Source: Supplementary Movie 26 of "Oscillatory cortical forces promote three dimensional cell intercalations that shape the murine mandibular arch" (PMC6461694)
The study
The authors image live, intact mouse embryos at about the 19 to 21 somite stage by light sheet microscopy. They ask how cells in the mandibular portion of the first branchial arch behave as it takes shape, and what the signalling gene Wnt5a does there.

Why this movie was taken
It is cited in the section on Wnt5a-/- (loss-of-function) embryos, for comparison with normal embryos. It is a 3D rendering of a small volume holding a few mesenchymal cell nuclei, probably from the middle of the arch (its exact legend was not available). Green is presumably the nuclear label H2B-GFP; cell membranes are not shown. There is a single panel: a box with axes in µm, about 28 µm in X and Y and 32 µm in Z, with coloured direction arrows at lower left. The viewing angle differs between the first and last frames, so camera rotation must be told apart from nuclear movement. Light sheet sessions used 10 min intervals over 3 to 4 h; this movie's exact interval and duration are not known.

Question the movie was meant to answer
How do neighbouring mesenchymal nuclei in a Wnt5a-/- arch change position relative to one another over time, if at all?

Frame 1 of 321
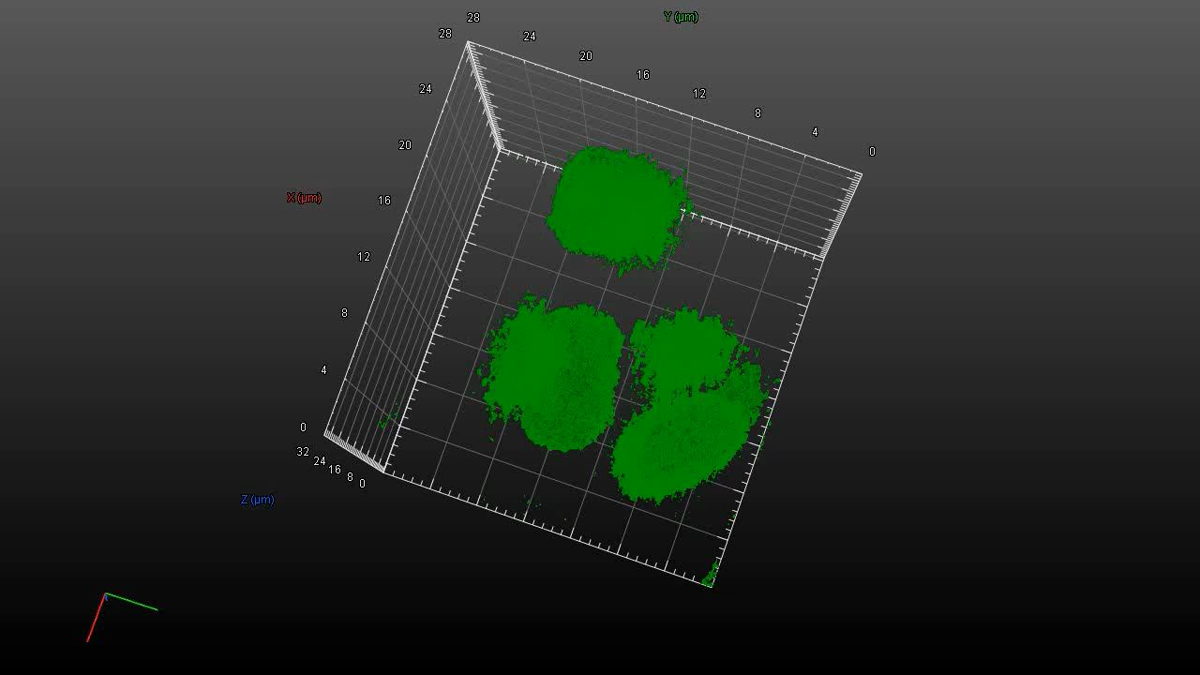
These are nuclei of mesenchymal cells, probably from the core of the mandibular arch, the outgrowth that will form the lower jaw. The H2B-GFP presumably marks their chromatin, so each body stands in for one cell, and the dark gaps hold unlabelled cytoplasm, membrane and matrix. Arch mesenchyme is a loosely packed, three-dimensional tissue of neural crest and mesodermal origin. It can change shape through growth and division, but also if its cells squeeze between one another and exchange neighbours. Wnt5a is a secreted, mainly non-canonical Wnt that in other tissues, such as limb bud mesenchyme, helps orient cell polarity and movement. This embryo lacks it, so the test is whether neighbouring nuclei still rearrange.

At the start I count about five nuclei, roughly 8 to 12 µm long: one set apart, and two pairs that overlap along the line of sight. Overlap here need not mean contact, because the members of a pair may lie at different depths. Their rounded to oval outlines suggest interphase, with no obvious mitotic figure, although the surface rendering hides chromatin texture. The long axes of the two clearest ovals point in different directions, but so few nuclei cannot establish a loss of alignment. One frame shows arrangement only; movement must be judged against the box as the view turns.

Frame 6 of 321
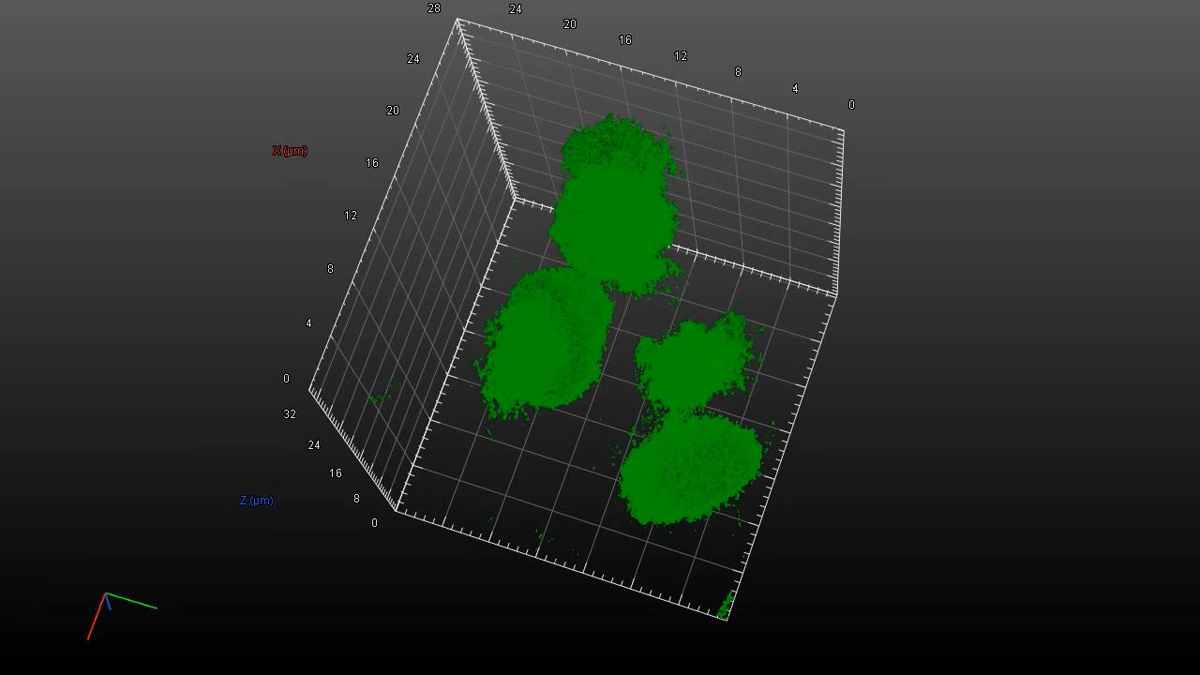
The nuclei show no convincing rearrangement over this interval. The box tilts steadily with them, and their apparent sliding fits neighbours at different depths being seen from a new angle. The two nuclei that overlapped near the low-X, low-Y corner now look nearly separate, while those near the high-Y side stay superimposed, so neither change is evidence of cells parting or crowding together. The oblique view does show that mesenchymal cells here are stacked in three dimensions rather than lying in a sheet.

My earlier count needs correcting: the nucleus I described as set apart probably hides at least one more at another depth, because a second, rougher body emerges beside it as the view turns. A nucleus elongated in depth is less likely, given the notch between the two. This is therefore not a division, and no shape change suggests mitosis. Whether cells without Wnt5a exchange neighbours remains untested.

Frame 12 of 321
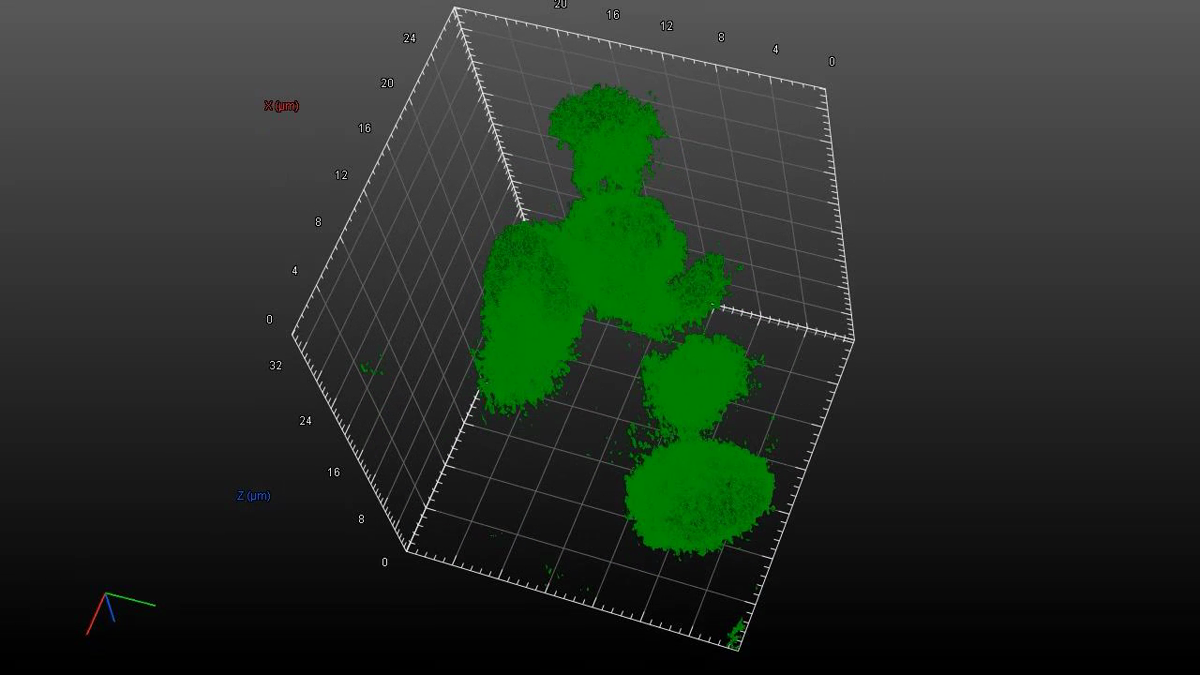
The mesenchymal nuclei still show no convincing exchange of neighbours. As the box keeps tilting, bodies at different depths slide steadily past one another in view, as expected of fixed nuclei.

The clearest case is the small lobe that seemed to project from the irregular nucleus in the low-X, low-Y pair. It draws away smoothly and now appears beside the central nucleus, so it is probably a separate body. It shifts with the box's high-Z edge, nearest the viewer. It should not be read as a nuclear bleb, a daughter nucleus or a cell changing partners. It could be a whole nucleus or one clipped by the edge of the chosen volume. The far cap similarly separates in view from the central nucleus, though a neck of signal still joins them.

My earlier count of five was too low, although the high-Y "pair" could be one nucleus stretched by axial blur. The mutant cells' local packing is becoming clearer, but their motility remains untested.

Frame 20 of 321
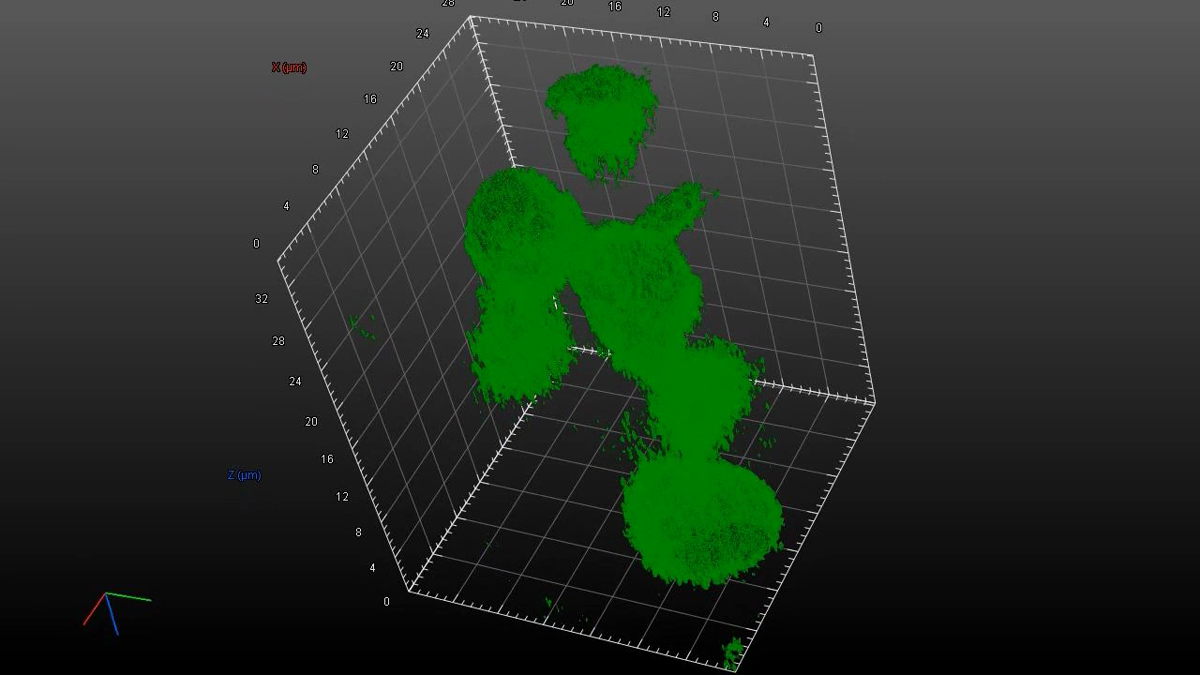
The Wnt5a-/- mesenchymal nuclei still show no convincing neighbour exchange, because the box keeps turning and their gradual opposite shifts fit fixed bodies at different depths. The far cap now stands clear of the central nucleus, which comes to overlap the smaller nucleus near the low-X, low-Y corner. Neither change needs a cell to move. H2B-GFP marks chromatin, so the apparent bridges are probably overlap or blur rather than cell contacts.

The high-Y body now shows a waist between a smooth, round part and a rougher one, which favours two closely stacked nuclei over the single stretched nucleus I suggested. Because the waist emerges as the view turns, it is not evidence of division.

The small lobe keeps shifting with the box's near, high-Z and low-X edge, as a body close to the viewer should. Its thin profile could be a nucleus clipped by the volume's boundary.

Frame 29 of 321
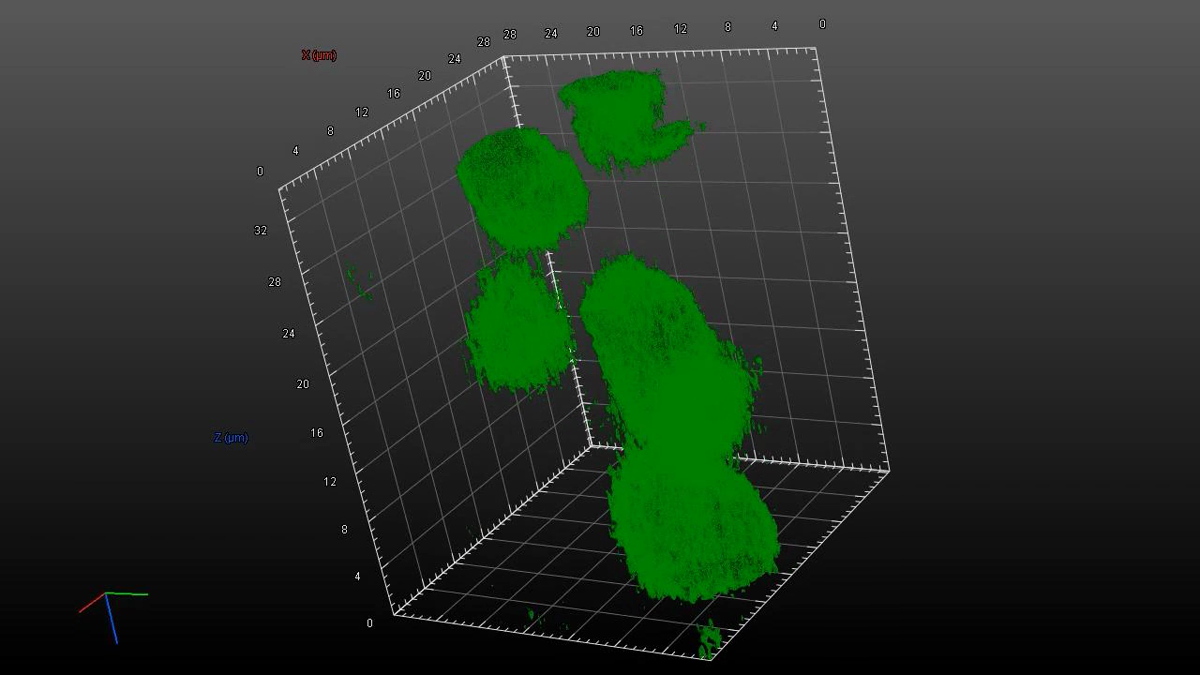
The Wnt5a-/- mesenchymal nuclei still show no neighbour exchange. Each keeps its outline and even its ragged fringe while the box swings toward a side view, so this opening stretch is probably one time point being turned, not cells at rest. Immobility therefore cannot be inferred.

The near-side view does resolve the packing. The high-Y pair now has a narrow gap between a smooth nucleus and a rougher one, which strongly supports two stacked cells. The central nucleus parts in view from this pair and overlaps the smaller nucleus and the large one near the low-Z face, where merged signal need not mean contact. The small lobe rises smoothly away from the central nucleus to overlap the far cap, as expected for a body near the high-Z face.

I now count about seven bodies. The cap's flat edge runs roughly along the high-Z boundary, so it is probably a nucleus cut by the volume, not an abnormally shaped one.

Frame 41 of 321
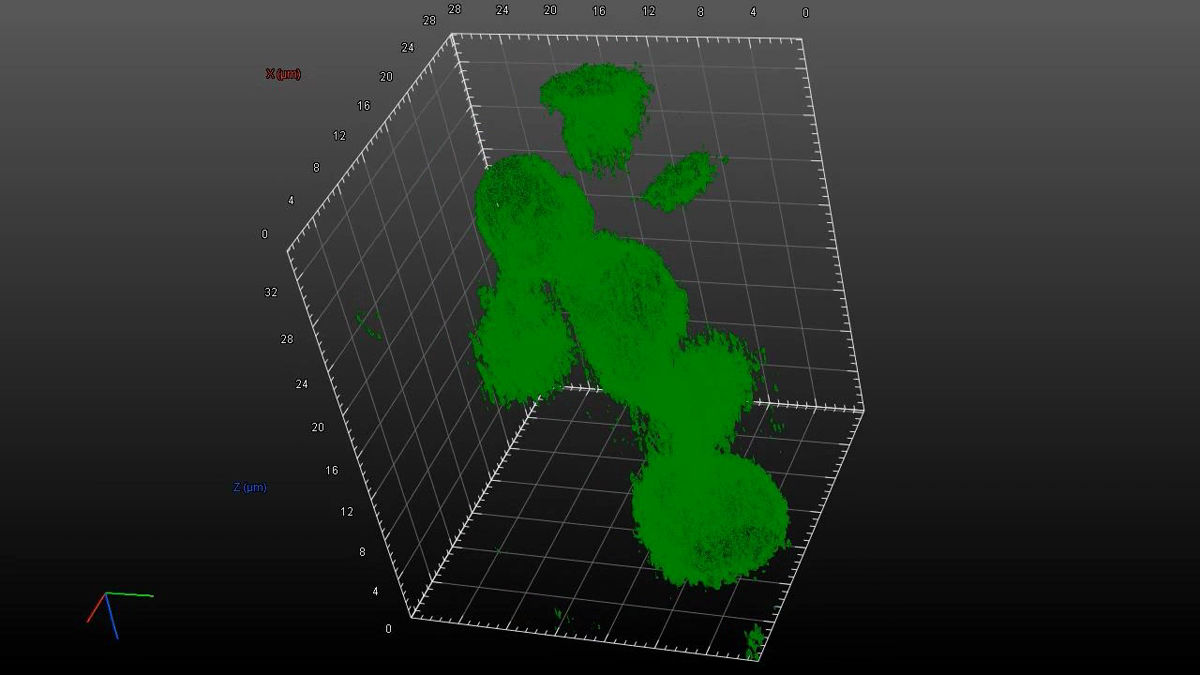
The Wnt5a-/- mesenchymal nuclei again show no visible exchange of neighbours, and the view now offers a useful check. The box's swing reverses early in this interval, and the nuclei slide back roughly the way they came. The small lobe drops clear of the far cap and stands alone. The central nucleus comes to overlap the high-Y pair again, while the smaller nucleus beside it becomes more distinct. Cells migrating or intercalating would be unlikely to retrace their paths with the camera, so this strengthens the case for one time point being turned.

The separations support seven bodies, including the probably clipped lobe and cap, rather than a nucleus budding or dividing. The neck between the smaller nucleus and the large low-Z one persists as the view changes, so those two probably lie close together, although blur could bridge them. Whether loss of Wnt5a limits movement is still untested.

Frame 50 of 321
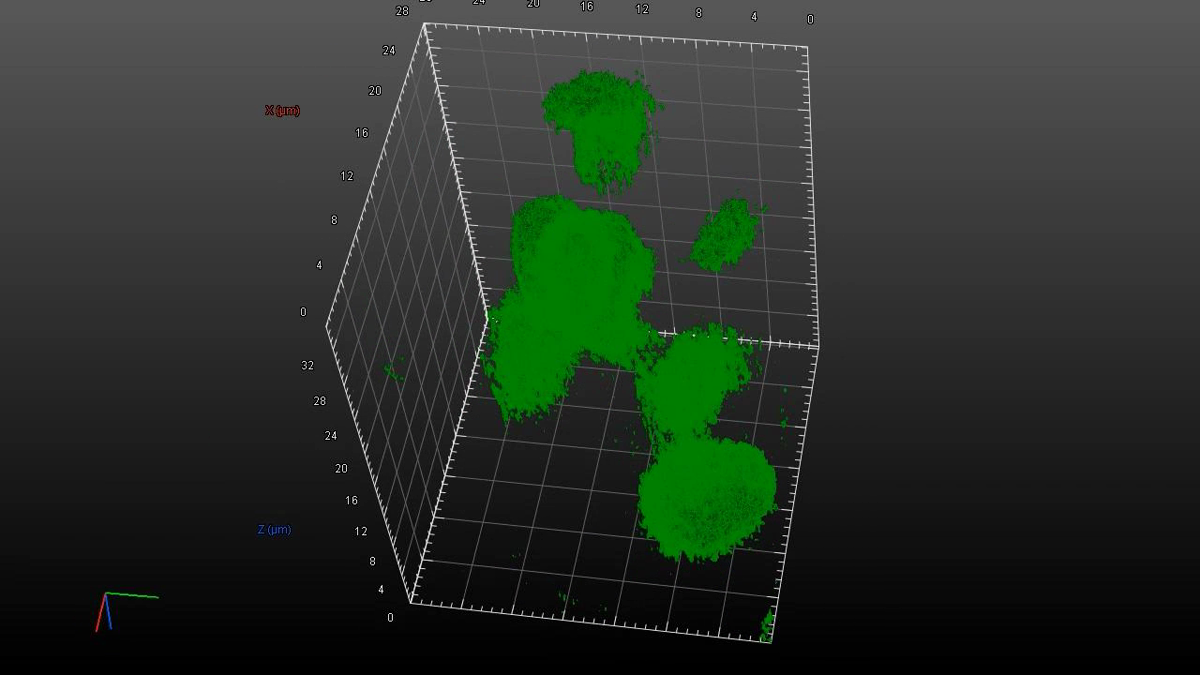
The Wnt5a-/- mesenchymal nuclei still show no neighbour exchange. The box keeps swinging back toward its opening orientation, and each nucleus keeps its size and outline as it shifts smoothly with it. The central nucleus slides across the high-Y pair, closing the gap that had separated it from the rougher member, while pulling almost clear of the smaller nucleus on its other side. A real cell leaving one neighbour for another could look like this, but a nucleus at a different depth seen from a new angle explains it without any movement.

The neck between the smaller nucleus and the large low-Z one has thinned to a ragged strip, so I gave its persistence too much weight: much of it was overlap. The two cells may still be near neighbours, but nuclear signal cannot show contact between their membranes. No nucleus rounds up, condenses or divides, and the mutant cells' motility remains untested.

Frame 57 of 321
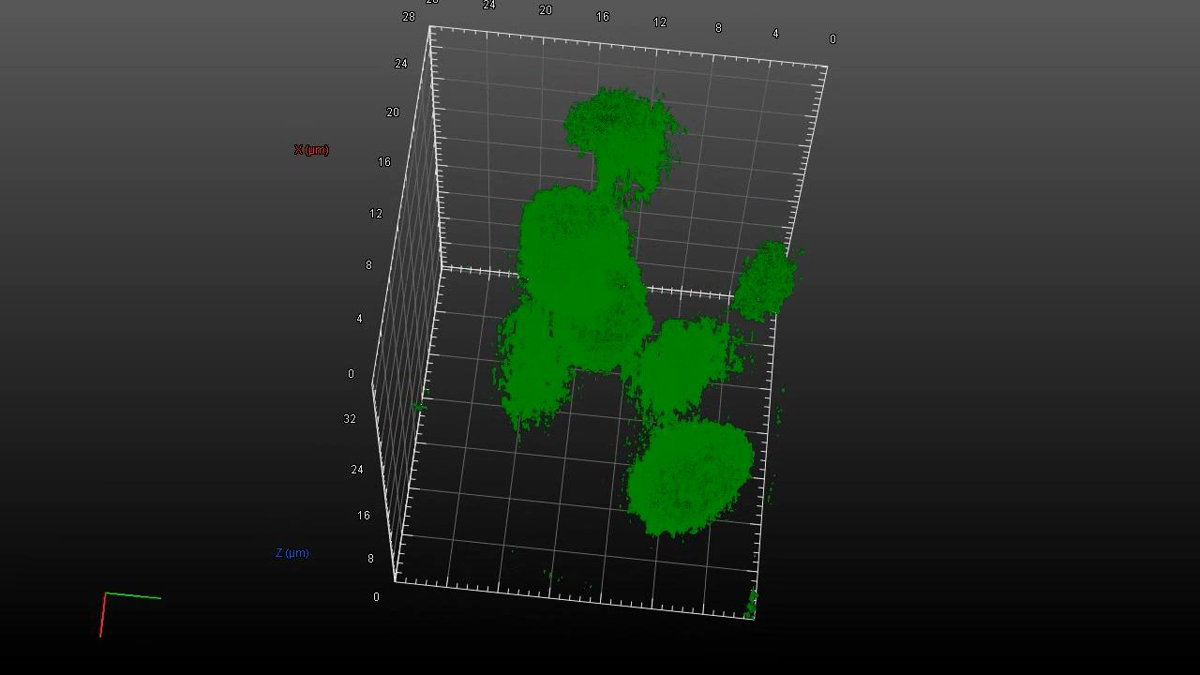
The Wnt5a-/- mesenchymal nuclei still show no convincing neighbour exchange. The box turns further, until the view runs nearly along Z, and bodies at different depths shift in opposite directions. The central nucleus and the smooth member of the high-Y pair first line up as one rounded outline, then emerge as a longer, two-lobed one. Taken alone, this could pass for a nucleus stretching or starting to divide, but both bodies were already distinguishable and the outline follows the view. Their relative shift runs on in one direction, so the two cross over: the earlier central nucleus emerges on the high-X side, and the smooth one on the low-X side. The opening turn places the smooth nucleus about 20 µm nearer the high-Z face than the central one, so they are not packed against each other, however closely they overlap here.

The smaller nucleus briefly stands clear of this group, then meets it again in view, so neither step shows cells parting or joining. The large low-Z nucleus also looks more obliquely oval, a reminder that these projections cannot reveal how the mutant cells are oriented. Motility remains untested.

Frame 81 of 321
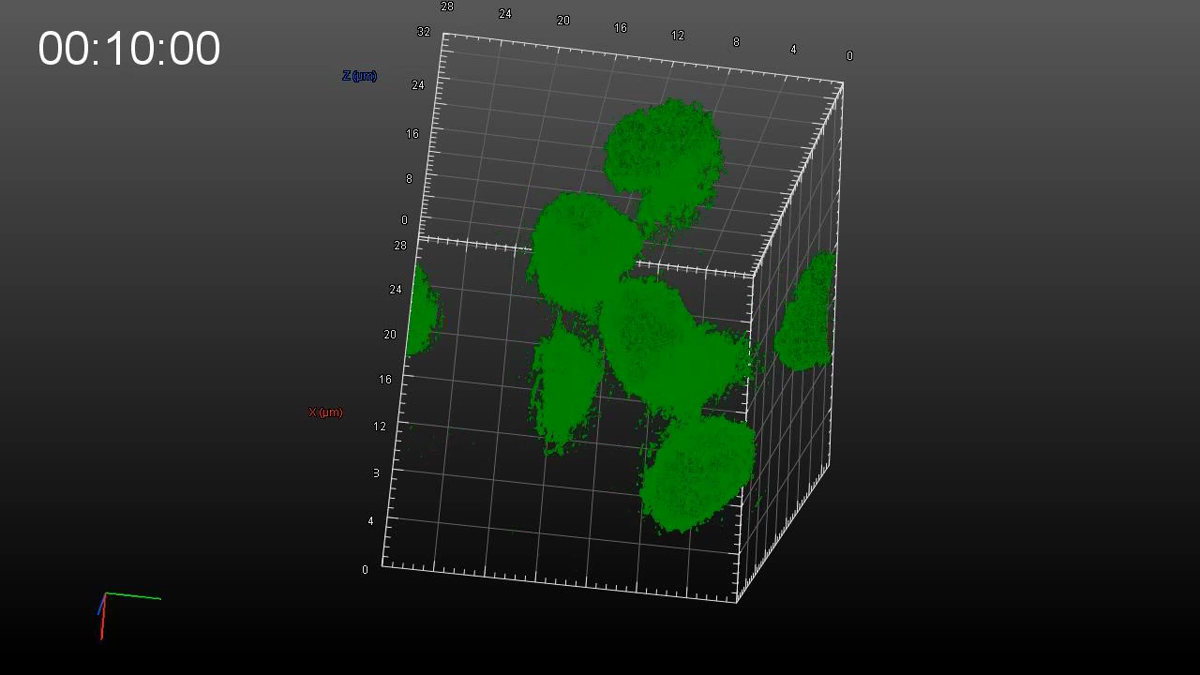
The Wnt5a-/- nuclei now move in real time, mostly as a group. The clock has started and the box has stopped turning, which supports my reading that the opening was one time point. From 0 to 10 minutes (if the clock reads h:min:s), nearly all the nuclei shift about 1 to 2 µm toward low Y, in two steps set by the sampling. They also move somewhat toward low X or low Z, which this fixed view cannot separate. A new nucleus edges in at the high-Y face. The thin lobe at the high-Z boundary swells before the low-Y face cuts it, and the cap, clipped at the same high-Z boundary, fills out, so both are probably being carried further into the volume. Such shared displacement fits tissue growth, whole-embryo drift or imperfect registration better than individual migration.

The opening turn shows which nuclei are really close. The rounded, high-X nucleus here is the one that was central before. It lies about 20 µm deeper than the smooth nucleus now central in view, which overlaps a smaller nucleus that is also about 20 µm deeper. Clearer outlines around the rough and rounded nuclei are therefore weak evidence of cells parting, and thinner signal at their fringes contributes. No cell inserts between others, and none divides. Ten minutes is too short to judge whether they can.

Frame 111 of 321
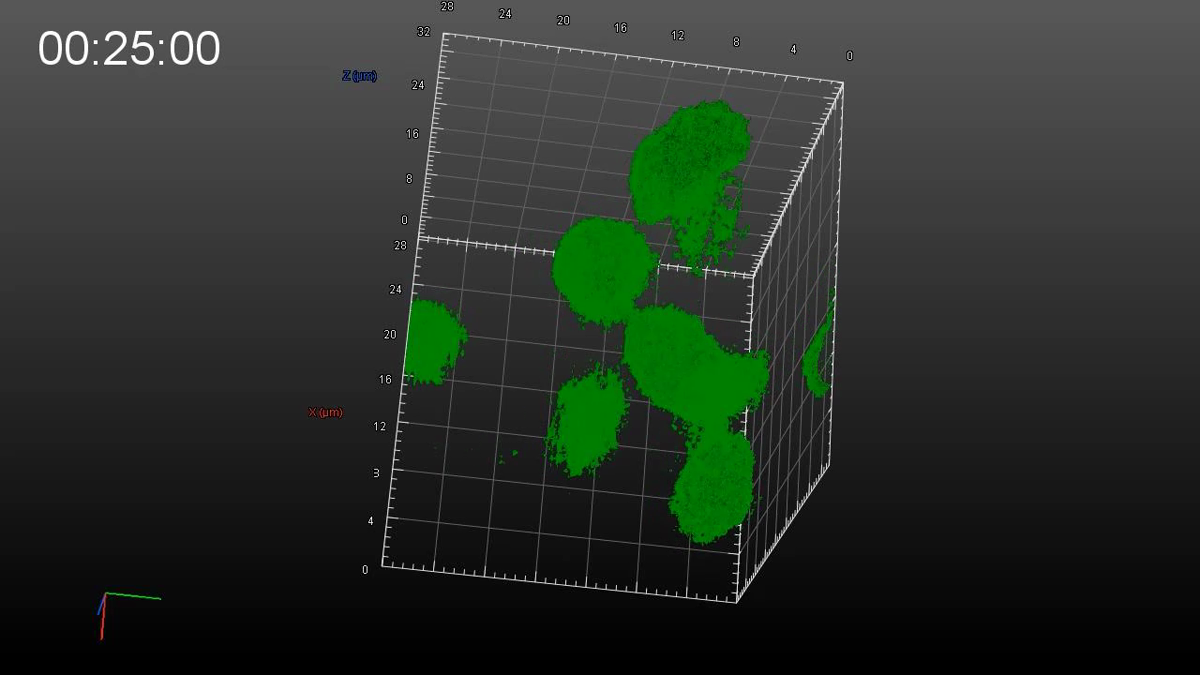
The Wnt5a-/- nuclei keep travelling together and exchange no neighbours. From 10 to 25 minutes most shift about 1.5 to 2 µm toward low Y and also toward low X or low Z, in jumps about 5 minutes apart that probably reflect the sampling. The nucleus entering at high Y advances as the one at the low-Y face shrinks to a sliver, so both fit passage through a fixed window. The low-X nucleus narrows because the low-Y boundary cuts it, not because it deforms. This common drift probably reflects arch growth or embryo movement.

On top of it, relative motion is slight. The rounded nucleus parts in view from the cap above it and stands farther from the rough nucleus below, while staying beside the central one. The opening turn put the rounded nucleus about 20 µm deeper than the cap and central nucleus and about 10 µm deeper than the rough one, so these gaps separate bodies at different depths, not touching cells. A slightly different drift at each depth would open or close them. Some of the change is also loss of weak fringe signal, since the rough nucleus has shrunk and the cap's tail has become patchy, so I would not claim real loosening. The two-lobed central group stays together in view, and none divides.

